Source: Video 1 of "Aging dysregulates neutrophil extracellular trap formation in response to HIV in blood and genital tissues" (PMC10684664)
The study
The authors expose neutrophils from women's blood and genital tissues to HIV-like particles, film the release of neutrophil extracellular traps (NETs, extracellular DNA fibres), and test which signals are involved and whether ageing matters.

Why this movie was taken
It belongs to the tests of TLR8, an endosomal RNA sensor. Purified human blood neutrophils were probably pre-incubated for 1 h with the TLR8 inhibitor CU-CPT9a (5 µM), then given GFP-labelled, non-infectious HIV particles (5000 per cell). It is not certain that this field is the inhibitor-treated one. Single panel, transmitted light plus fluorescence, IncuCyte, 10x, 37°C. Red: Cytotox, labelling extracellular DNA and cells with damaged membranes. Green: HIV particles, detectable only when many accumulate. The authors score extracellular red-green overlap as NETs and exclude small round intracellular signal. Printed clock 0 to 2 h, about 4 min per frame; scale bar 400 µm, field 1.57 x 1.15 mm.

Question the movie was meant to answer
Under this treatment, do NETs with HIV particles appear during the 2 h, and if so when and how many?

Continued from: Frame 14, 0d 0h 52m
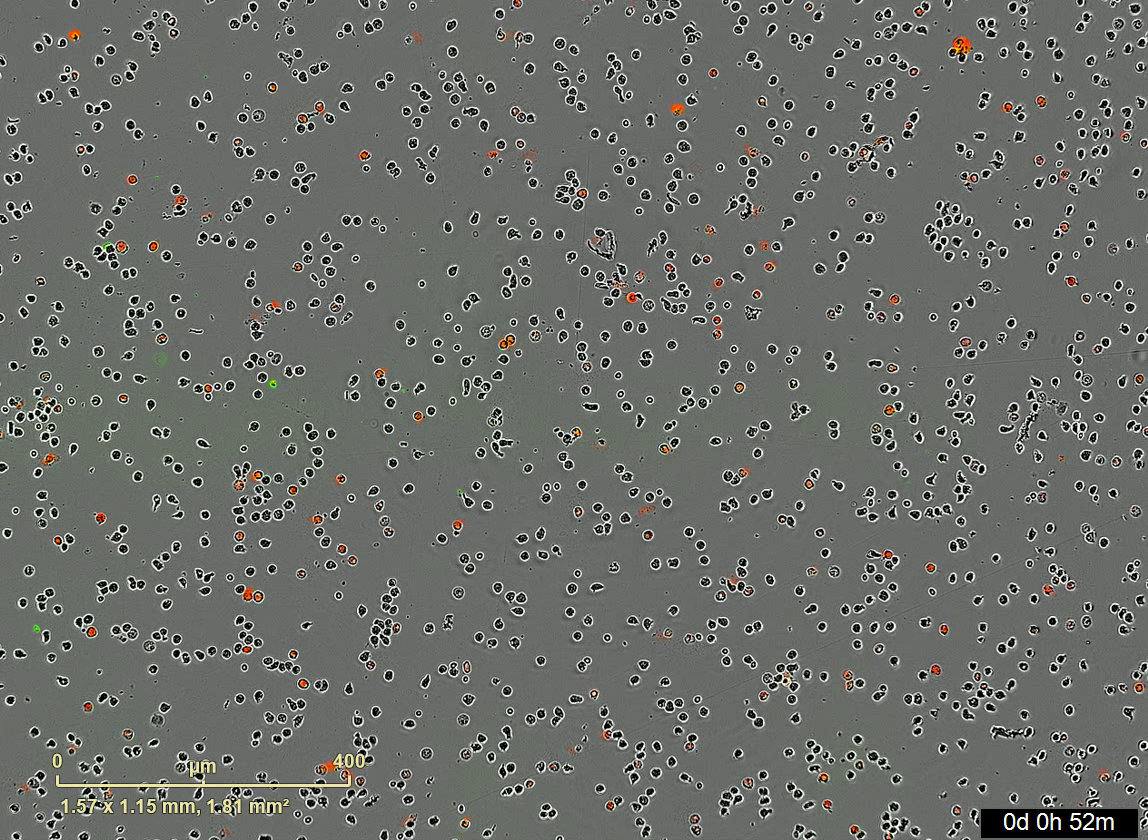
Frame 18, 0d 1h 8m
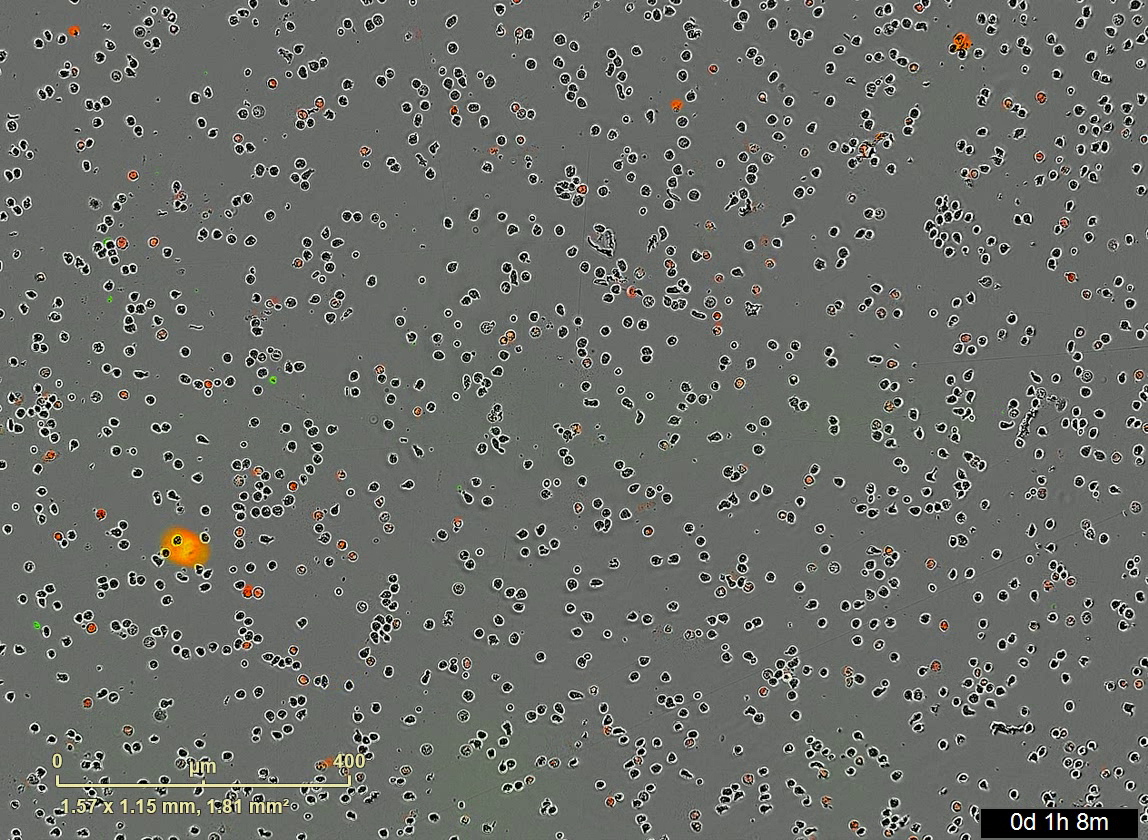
The neutrophils beneath the largest Cytotox- and GFP-positive mass so far did not produce it in place; it probably sank onto them from the medium. At 1 h 4 min it is a faint, even disc about 90 µm across, well out of focus. Four minutes later a brighter, more compact mass, about 65 µm across, lies roughly 250 µm away, while neighbouring neutrophils barely move. Cells at both sites keep sharp outlines, and no group of them had swollen or permeabilised beforehand. One drifting, settling aggregate of DNA and particles is the simplest reading, though NET material shed elsewhere or autofluorescent debris cannot be excluded. It strengthens the case that the three smaller clumps, still unspread, also arrived by settling.

A cell-sized Cytotox-positive body joins an intact neutrophil in the upper field at 1 h 4 min. A blurred body hung beside that spot 4 minutes before, so this too is probably a dead cell landing rather than a neutrophil losing its membrane there.

The thin DNA patches are almost gone. Permeabilised cells, which kept about 80% of their Cytotox signal to 1 h, have dropped to about 60%, so bleaching, dye loss or loss of their own DNA now contributes too. Most neutrophils still exclude Cytotox, and none clearly releases a NET.

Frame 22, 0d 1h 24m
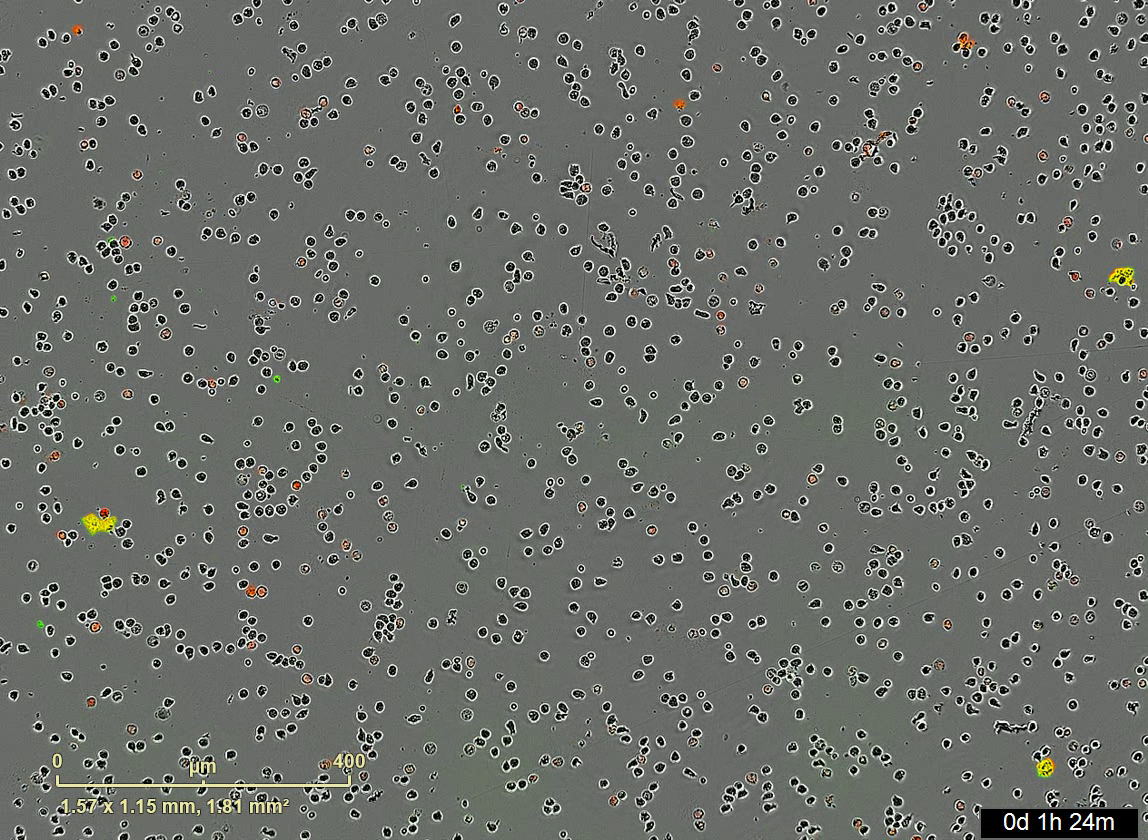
The neutrophils are gaining DNA- and particle-bearing material from above, with no visible release of it from cells in place. The large mass at the left travels another 110 µm or so by 1 h 12 min, sharpens into an irregular patch about 45 µm across beside an already Cytotox-positive cell, and by 1 h 16 min has lodged. On the right, a faint disc about 120 µm wide lies over unchanged neutrophils at 1 h 12 min; 4 minutes later a compact mass sits about 60 µm away, most simply the same aggregate landing. A third appears toward the lower right at 1 h 12 min, still blurred, and sharpens to half the area about 10 µm away by 1 h 16 min, so it too was landing.

All three then stay with their neighbours without spreading. Their GFP signal stays within about a tenth of its landing level while Cytotox holds or slips, by nearly a fifth in the left mass, so gradual dye or DNA loss explains the changing balance better than continued particle capture, although bright GFP signal is near the display limit. They would meet the overlap criterion for NETs, and could be NETs shed elsewhere; pre-formed DNA-particle clumps or autofluorescent debris also fit. Permeabilised cells now keep under a third of their starting Cytotox signal. None of the neutrophils is seen to permeabilise or release a NET.

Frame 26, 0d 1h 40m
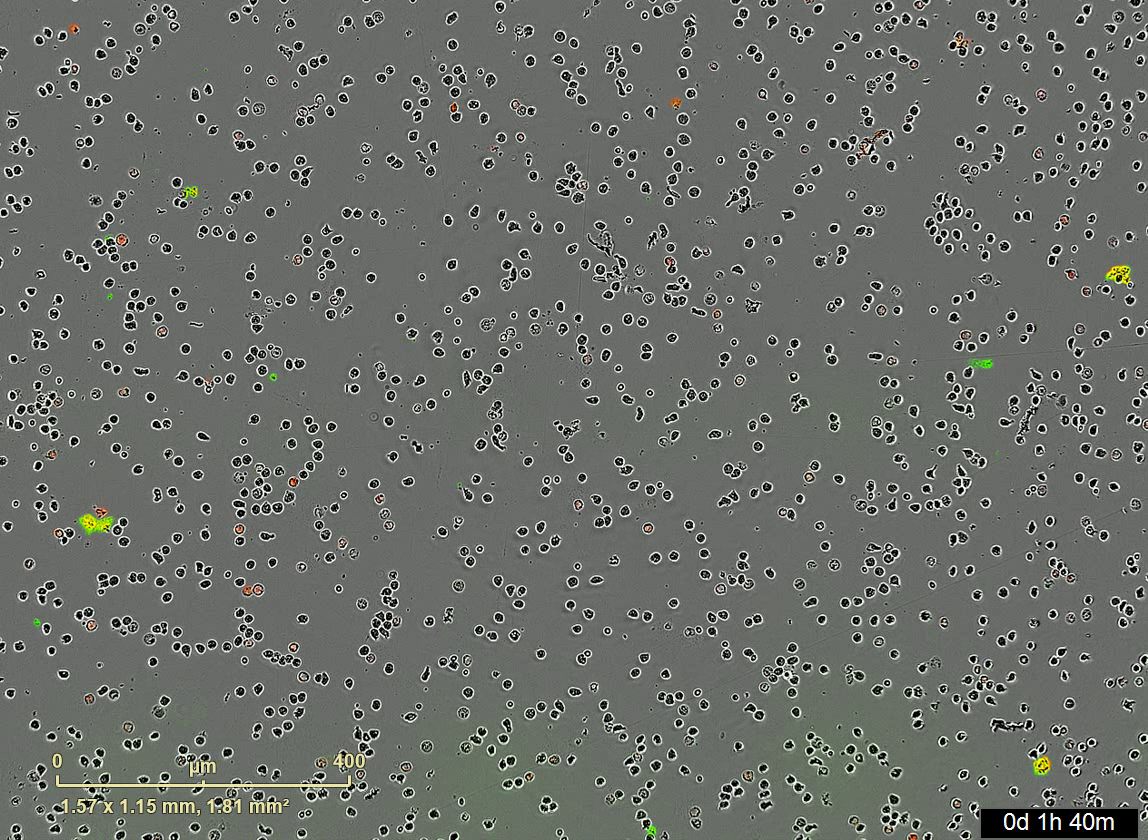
The neutrophils still show no visible NET release, but more GFP-labelled material is settling onto them. One aggregate crosses the upper field as a faint, out-of-focus disc at 1 h 28 min, lies about 240 µm away at 1 h 32 min, then shifts another 55 µm or so and lodges beside existing cells by 1 h 36 min, compact and about 20 µm across. Another hangs over the right side as a blurred GFP-positive disc at 1 h 36 min and by 1 h 40 min is a streaked clump about 100 µm away; one lodges at the lower margin. The lodged upper clump carries some Cytotox signal; the right-hand one is almost GFP alone, suggesting aggregated particles with little detectable DNA and a poor match to the NET criterion.

The three large masses stay put without spreading and hold their GFP signal. The three older compact candidates behave differently: their GFP-channel signal falls in step with Cytotox, by a third to three-quarters in this interval. That core may therefore be spill-over from very bright Cytotox or autofluorescence rather than captured particles, though particle loss would look alike. Permeabilised cells have lost nearly all their Cytotox signal by bleaching, dye loss or DNA loss, so a cell that looks negative now is not necessarily intact. Suspended GFP haze has strengthened over the lower field.

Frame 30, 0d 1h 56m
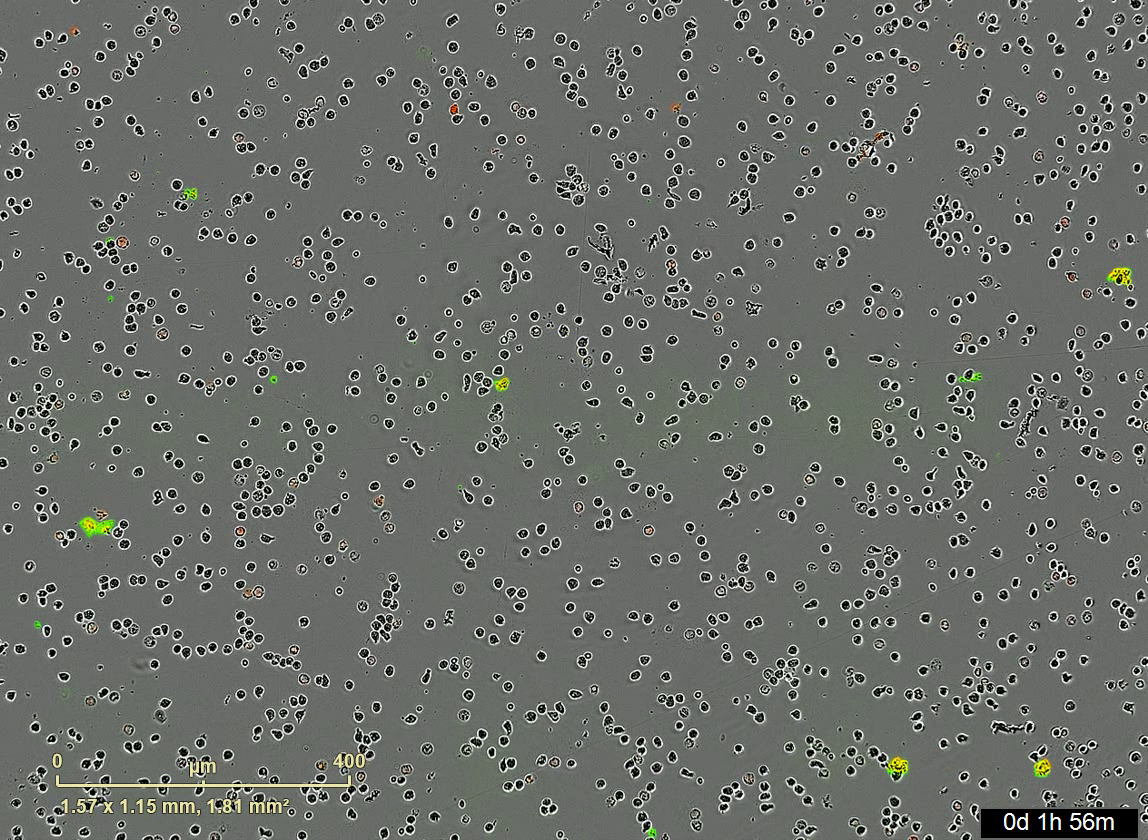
The neutrophils still release no visible NETs; two more DNA- and particle-bearing aggregates reach them instead. Toward the lower right, a bright out-of-focus disc about 50 µm across appears at 1 h 48 min, then by 1 h 52 min lies some 45 µm away as a sharp patch about 30 µm wide, and stays there. Near mid-field, another disc at 1 h 52 min becomes a compact mass about 20 µm across, some 95 µm away, though only one frame shows it there. Both carry Cytotox and GFP before landing, and no cell nearby swelled or permeabilised first, so they were probably not formed in place. Shed NETs, pre-formed clumps and autofluorescent debris remain possible. A faint GFP disc about 95 µm wide also passes over the upper right at 1 h 48 min and is gone 4 minutes later, so such bodies are still afloat.

The nearly GFP-only clump at the right shifts another 20 µm or so by 1 h 44 min before settling beside neutrophils, so it had not lodged when last described. Few of the permeabilised cells of the start still show Cytotox, so its absence no longer proves an intact membrane, although fresh arrivals still show it clearly. Overlap counts here rise mainly through deposition, so they do not reveal how TLR8 inhibition affects NETosis.

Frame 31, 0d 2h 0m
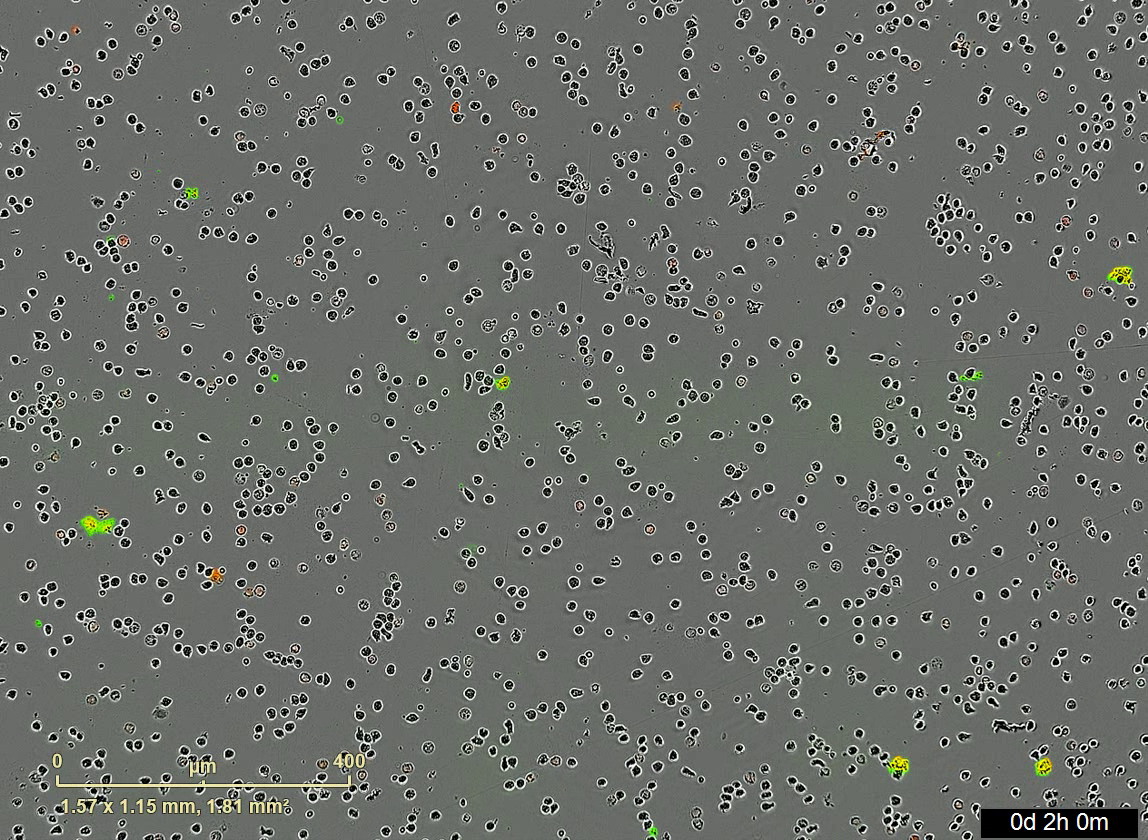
The neutrophils end the 2 h with no NET release visible in place, although one more DNA-bearing mass has joined them. In the lower left, a Cytotox-rich body about 20 µm across now fills a gap between neutrophils. The four cells around that gap in the previous frame are all still there, so none of them burst to make it. It was probably carried in; an out-of-focus body about 150 µm away has vanished and could be its source. Unlike the GFP-rich aggregates, it is mainly DNA with a weaker GFP contribution, so a shed NET fragment or a dying neutrophil that drifted in are plausible, and no later frame tests whether it stays. Its bright Cytotox shows that newly arrived DNA still registers, even though cells permeabilised from the start have almost lost their signal.

The mid-field mass has held its place among its neighbours, supporting the landing inferred last time, and the other large masses have not spread. The neutrophils are nearly still and mostly round. Overlap is therefore present at 2 h, but its timing mostly records arrival, and without a control field the low NETosis cannot be credited to TLR8 inhibition.

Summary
Neutrophils can engulf HIV-like particles, whose RNA can engage endosomal TLR8, or expel chromatin as NETs that may bind particles. Here, most of roughly 900 neutrophils excluded Cytotox, and none was clearly seen to become Cytotox-positive in place or to release DNA. At 0 min, about two dozen extracellular DNA patches and streaks were already present, probably from earlier cell damage or very early release. Some neutrophils then polarised and crawled: elongated cells rose from about one in ten to one in five near 24 min, and movement peaked at 8 to 20 min, then almost stopped. The early DNA faded steadily, to about 40% of its Cytotox signal by 32 min and 15% by 52 min, while permeabilised cells still held most of theirs. Digestion, dispersal and uptake are possible. From about 1 h, permeabilised cells lost signal too, so late Cytotox absence does not prove an intact membrane. Compact Cytotox-positive masses appeared at 4, 8, 16 and about 32 min, then larger ones with strong GFP from 1 h 4 min. Several were seen out of focus or displaced before they lodged among unchanged neutrophils, so deposition explains them better than release in place. None spread.

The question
The movie answers partly. Extracellular DNA-particle overlap does appear: three small compact candidates by 36 min (first seen at 4, 8 and about 32 min), three large masses lodged by 1 h 24 min, and about five more by 2 h, including one weak in GFP and one weak in Cytotox. The body arriving at 16 min is Cytotox-rich with no distinct GFP core. The three early candidates are doubtful, because their GFP-channel signal later fades in step with Cytotox, whereas the large masses keep theirs. That leaves roughly ten candidates among about 900 neutrophils, most of the convincing overlap after 1 h, and I saw no neutrophil release any of them. The frames from 1 h 4 min to 1 h 16 min and from 1 h 48 min to 1 h 56 min best show arrival from the medium. Confirmed NETs formed in place: none; shed NETs remain possible. The authors title this movie as TLR8 inhibition blocking early NETs, and the lack of visible release fits, but without a treatment label or a matched uninhibited field it does not show that TLR8 inhibition is the cause.

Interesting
1. Early DNA disappears much faster than the signal of equally bright permeabilised cells (0 to 52 min). Nuclease digestion, dispersal or uptake by neighbours could do this; neutrophil numbers beside the patches examined did not rise. I am confident that uniform bleaching is not the main cause here, but not of the true one. In the TLR7/9-inhibitor movie of the same study, patches also vanish early but permeabilised cells pale as well. Test with DNase inhibition, uptake blockade, less frequent illumination and re-staining with fresh dye.

2. Mixed DNA-particle masses arrive by settling. They could be NETs shed elsewhere that carry virions, or pre-formed clumps of particles and cell debris. I am fairly confident of settling for those seen displaced, less so for the rest. Test with cell-free wells, DNase-treated or filtered particles, z-stacks and staining for citrullinated histone and elastase.

3. Neutrophil crawling is brief and ends by about 30 to 40 min without visible NETosis. Contact with particles, or simply settling and adhering to the plastic, could trigger it; I cannot separate these. The clusters around a Cytotox-positive cell and around DNA existed at time zero, so they are not evidence of LTB4-type recruitment. Test with particle-free wells, tracked from plating, with and without the inhibitor.

